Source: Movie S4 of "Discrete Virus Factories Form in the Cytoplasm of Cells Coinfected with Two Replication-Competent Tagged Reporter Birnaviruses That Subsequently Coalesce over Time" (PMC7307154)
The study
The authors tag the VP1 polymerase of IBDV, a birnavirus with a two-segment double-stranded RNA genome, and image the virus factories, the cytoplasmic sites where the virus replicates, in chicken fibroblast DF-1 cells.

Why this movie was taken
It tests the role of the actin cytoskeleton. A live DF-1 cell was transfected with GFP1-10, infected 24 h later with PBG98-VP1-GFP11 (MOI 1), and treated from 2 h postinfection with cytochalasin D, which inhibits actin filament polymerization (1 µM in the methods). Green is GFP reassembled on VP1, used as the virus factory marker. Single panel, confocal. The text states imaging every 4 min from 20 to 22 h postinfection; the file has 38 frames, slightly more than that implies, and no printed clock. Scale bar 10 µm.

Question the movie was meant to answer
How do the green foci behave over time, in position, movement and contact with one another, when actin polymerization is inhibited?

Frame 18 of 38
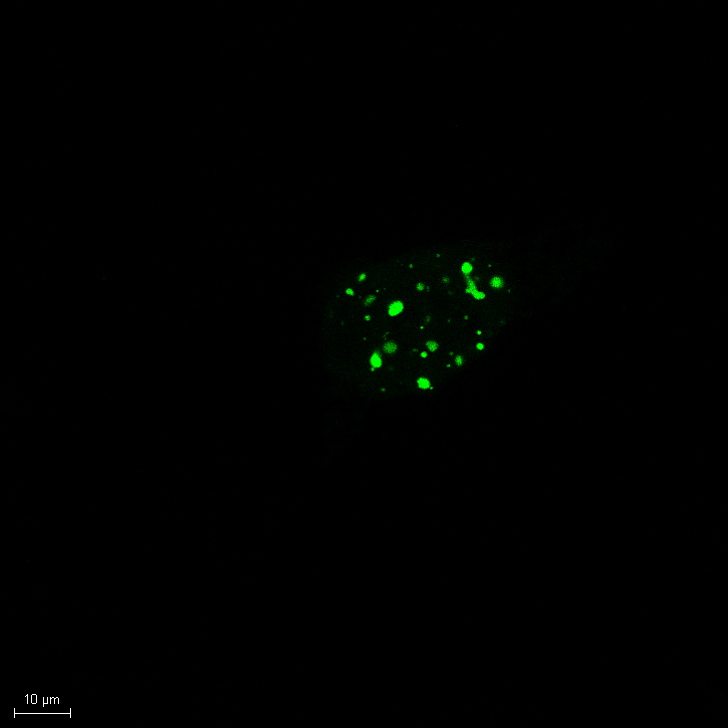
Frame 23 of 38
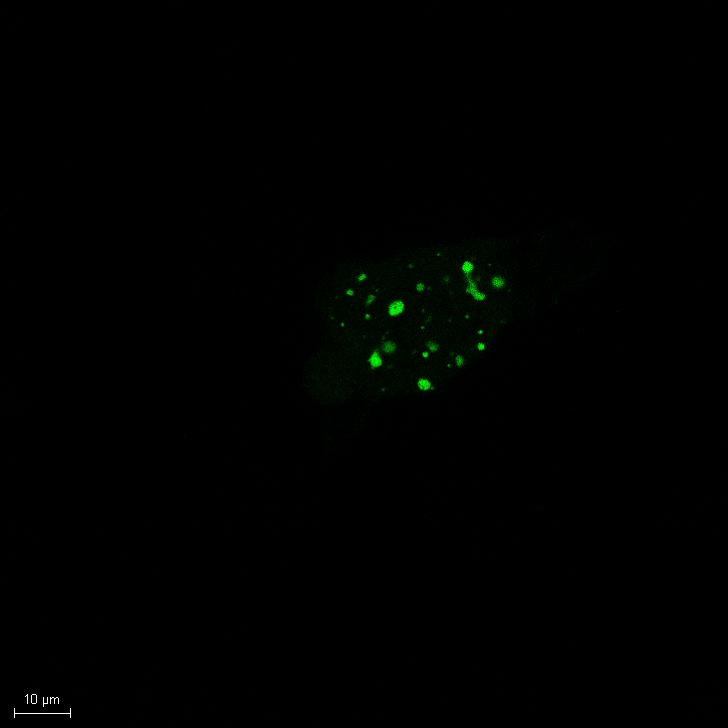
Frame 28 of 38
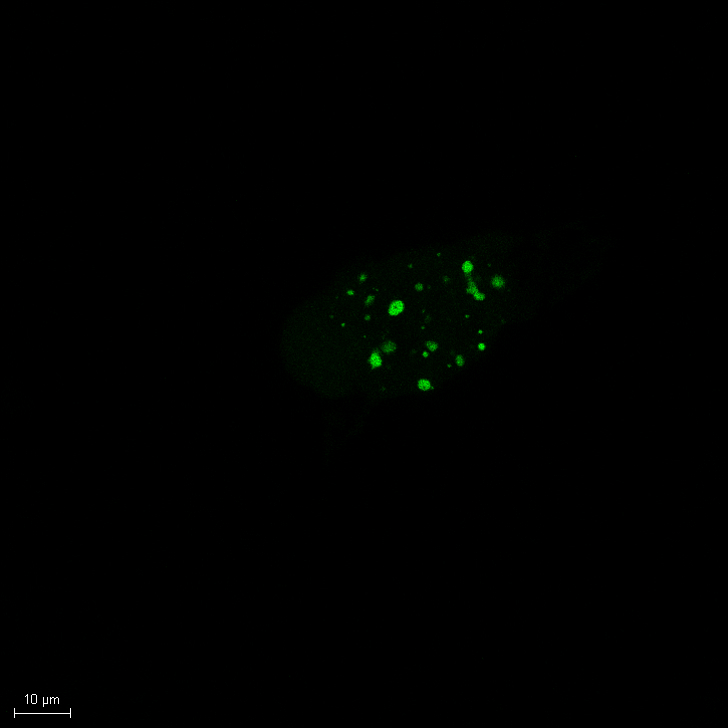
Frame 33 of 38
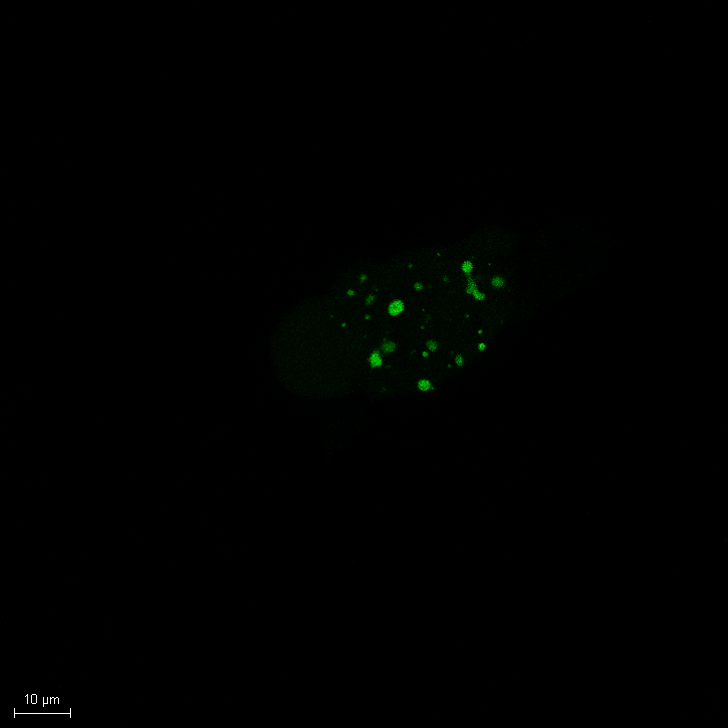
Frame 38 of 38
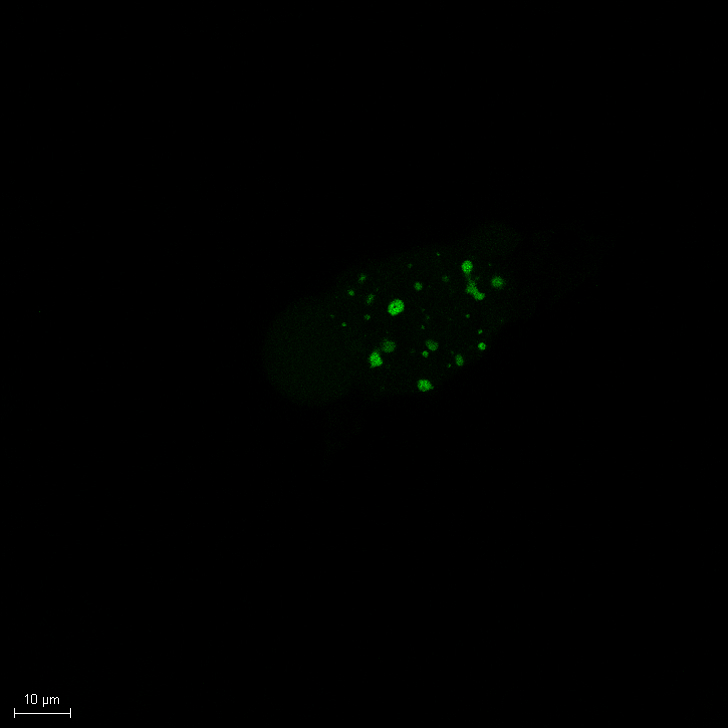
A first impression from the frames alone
Blebs fill with diffuse VP1 but leave every factory behind. Seen: a bleb appears at frame 21, grows to nearly 20 µm across, and fills evenly with faint VP1 signal. No focus enters it, and factories a few micrometres from its base shift by only about 0.2 µm or less. The shoulder bleb shows the same. Known: blebs inflate by cytosol flow where membrane leaves the cortex. Inference: the cell sorts soluble VP1 from factories, so factories are held by something other than newly assembled actin (membranes, microtubules, intermediate filaments or a gel-like cytoplasm). The bleb acts as an unplanned test of tethering. No new foci form in it for about an hour, so soluble VP1 alone may not be enough to nucleate factories there.

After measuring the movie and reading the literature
Swelling bleb leaves virus factories behind
In one infected cell treated with an actin drug, a membrane balloon nearly 19 micrometres wide filled with faint green signal while no bright virus factory was seen to enter it, as expected when fluid seeps out of a gel-like cell body.

The test that would show tethering, inert bodies of factory size beside the bleb with z-stacks, does not exist in these files. What follows is one cell in one plane.

When a membrane pulls off its actin cortex it balloons and cytosol runs in. Here a balloon appears at frame 21, grows to frame 38 without retracting, and reaches 18.8 µm by circle fit. Its green haze is as bright as the cell body or slightly brighter (about 9 against 7-8 grey levels), so soluble fluorescent protein entered rather than just water. No focus is detectable in it in frames 30-38; added spots of 20 grey levels would have been found, dimmer ones not. A smaller shoulder bleb looks the same by eye.

No tracked factory followed. Of 48 foci at frame 20, 22 could be linked to frame 38, with a median displacement of 0.19 µm. The four nearest trackable foci moved 0.28-0.50 µm, more than first stated, but none toward the bleb. My rough estimate of the inflow is a fluid column of nearly 20 µm, so freely suspended bodies should have been carried (inference).

The ordinary explanation is enough. Cytoplasm behaves as a fluid-soaked network, and severed actin acting as a sieve at an expanding bleb has been proposed (the nearest paper). Any micrometre-scale object might have behaved the same.

Several measurements cut against the first reading. The bleb grew from an end that was dim and factory-free from frame 1, with only three foci within 5 µm of its base. Net factory motion was already falling, although single steps stayed flat. Detected foci fell from 48 to 32 and dimmed much more than the haze; bleaching, focus change or a failing cell cannot be separated. The haze is assumed to be VP1, but a neighbour in Movie S2 shows haze without factories, so part may be unassembled GFP1-10 or background.

The idea that VP1 alone cannot seed factories is not tested. Later work reports that condensates need VP3 with VP1 and probably viral RNA.

None of the three other movies shows a bleb in the sampled frames, so there is no repeat. Untreated S1 has cell ends with haze and no factories, so this separation is not peculiar to blebs. The source passages, Figs 2, 6 and 7 and the supplement do not mention or show it; Fig 8 was not opened. I judge it real, unreported in what I read, and unsurprising: one new example of a known kind of bleb filtering.

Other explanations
1. Geometry: the bleb arose from an end already empty of factories (nucleus, vacuole or organelle-poor zone). FOR: factory-free zone in frames 1-20; only 3 foci within 5 µm of the base at frame 20. AGAINST: the 4 nearest trackable foci show no drift toward the bleb. Contributor, about 50%.
2. Specific tethering by microtubules, intermediate filaments or endosomal membrane. FOR: factory edges colocalise with tubulin and are at first associated with endosomes. AGAINST: untested here; factories are not membrane bound and behave as liquid. About 12% as a needed cause.
3. A failing cell with factories already slowing and fading. FOR: net motion falls and foci dim before and during blebbing. AGAINST: single steps do not fall, and body haze drops little, so no gross leakage. About 40% as context; bleaching or focus change could explain the dimming.
4. Factories in the bleb above or below the plane: not excluded; about 15%.
5. Focus or display artefact creating the bleb: small jump at frame 10 and thin lamellae come into view, but the bleb starts at 21 and grows steadily. Under 5%.
6. The haze is mostly unassembled GFP1-10 or autofluorescence rather than VP1. A neighbour in S2 shows haze without factories at 1.4-1.7 grey levels, dimmer than the bleb's 9, but gains are not comparable. About 25%; no uninfected transfected control is available.

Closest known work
NEAREST opened: PMC7817837, expanding blebs in mammalian cells; raises severed cortical actin as a sieve limiting particulate entry into a bleb. Same idea, no virus. What is left as new: one example with birnavirus factories as the excluded bodies.
PMC7307154 (source, opened): same movie; slowed factories, not the bleb.
PMC13008352 (opened): poroelastic cytoplasm, blebs as pressure gauges; no factories.
PMC3989058 (opened): review of blebs as cytoplasmic-flow protrusions, retraction needing a rebuilt cortex.
PMC8941928 (opened): same virus and tag; factories not membrane bound, FRAP recovery to 87% in 146 s; no bleb passage found.
PMC12893007 (opened): condensates need VP3, VP1 and probably viral RNA, which bears on the 'VP1 alone is not enough' inference.
PMC10218678 (opened): review, factory seeding on endosomes, cytoskeletal effects.
PMC10778383 (opened): vimentin and blebbing; the passage returned was background only.
PMC6391022 (abstract only): bleb inflation by inflow at constant cell volume.
No paper found in my searches showing birnavirus factories left out of a bleb.

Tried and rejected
Bleb as focus or display artefact: rejected, onset at 21 and steady growth. Stage drift hiding motion: median shift 20-38 under 0.1 µm per axis. A focus hidden in the bleb: none found in frames 30-38, with synthetic spots as positive control; spots of 10 grey levels or less would be missed. My first spot search scored 25 because the mask included a focus present before the bleb; moving the mask beyond the old edge removed it. Pull toward the bleb: 4 near foci -0.03 to +0.03 µm; 26 far foci mean -0.04, sd 0.14 µm. 'No new foci means VP1 alone cannot nucleate': not a test, since VP3 and viral RNA in the bleb are unknown and new-focus formation in the body was not measured.

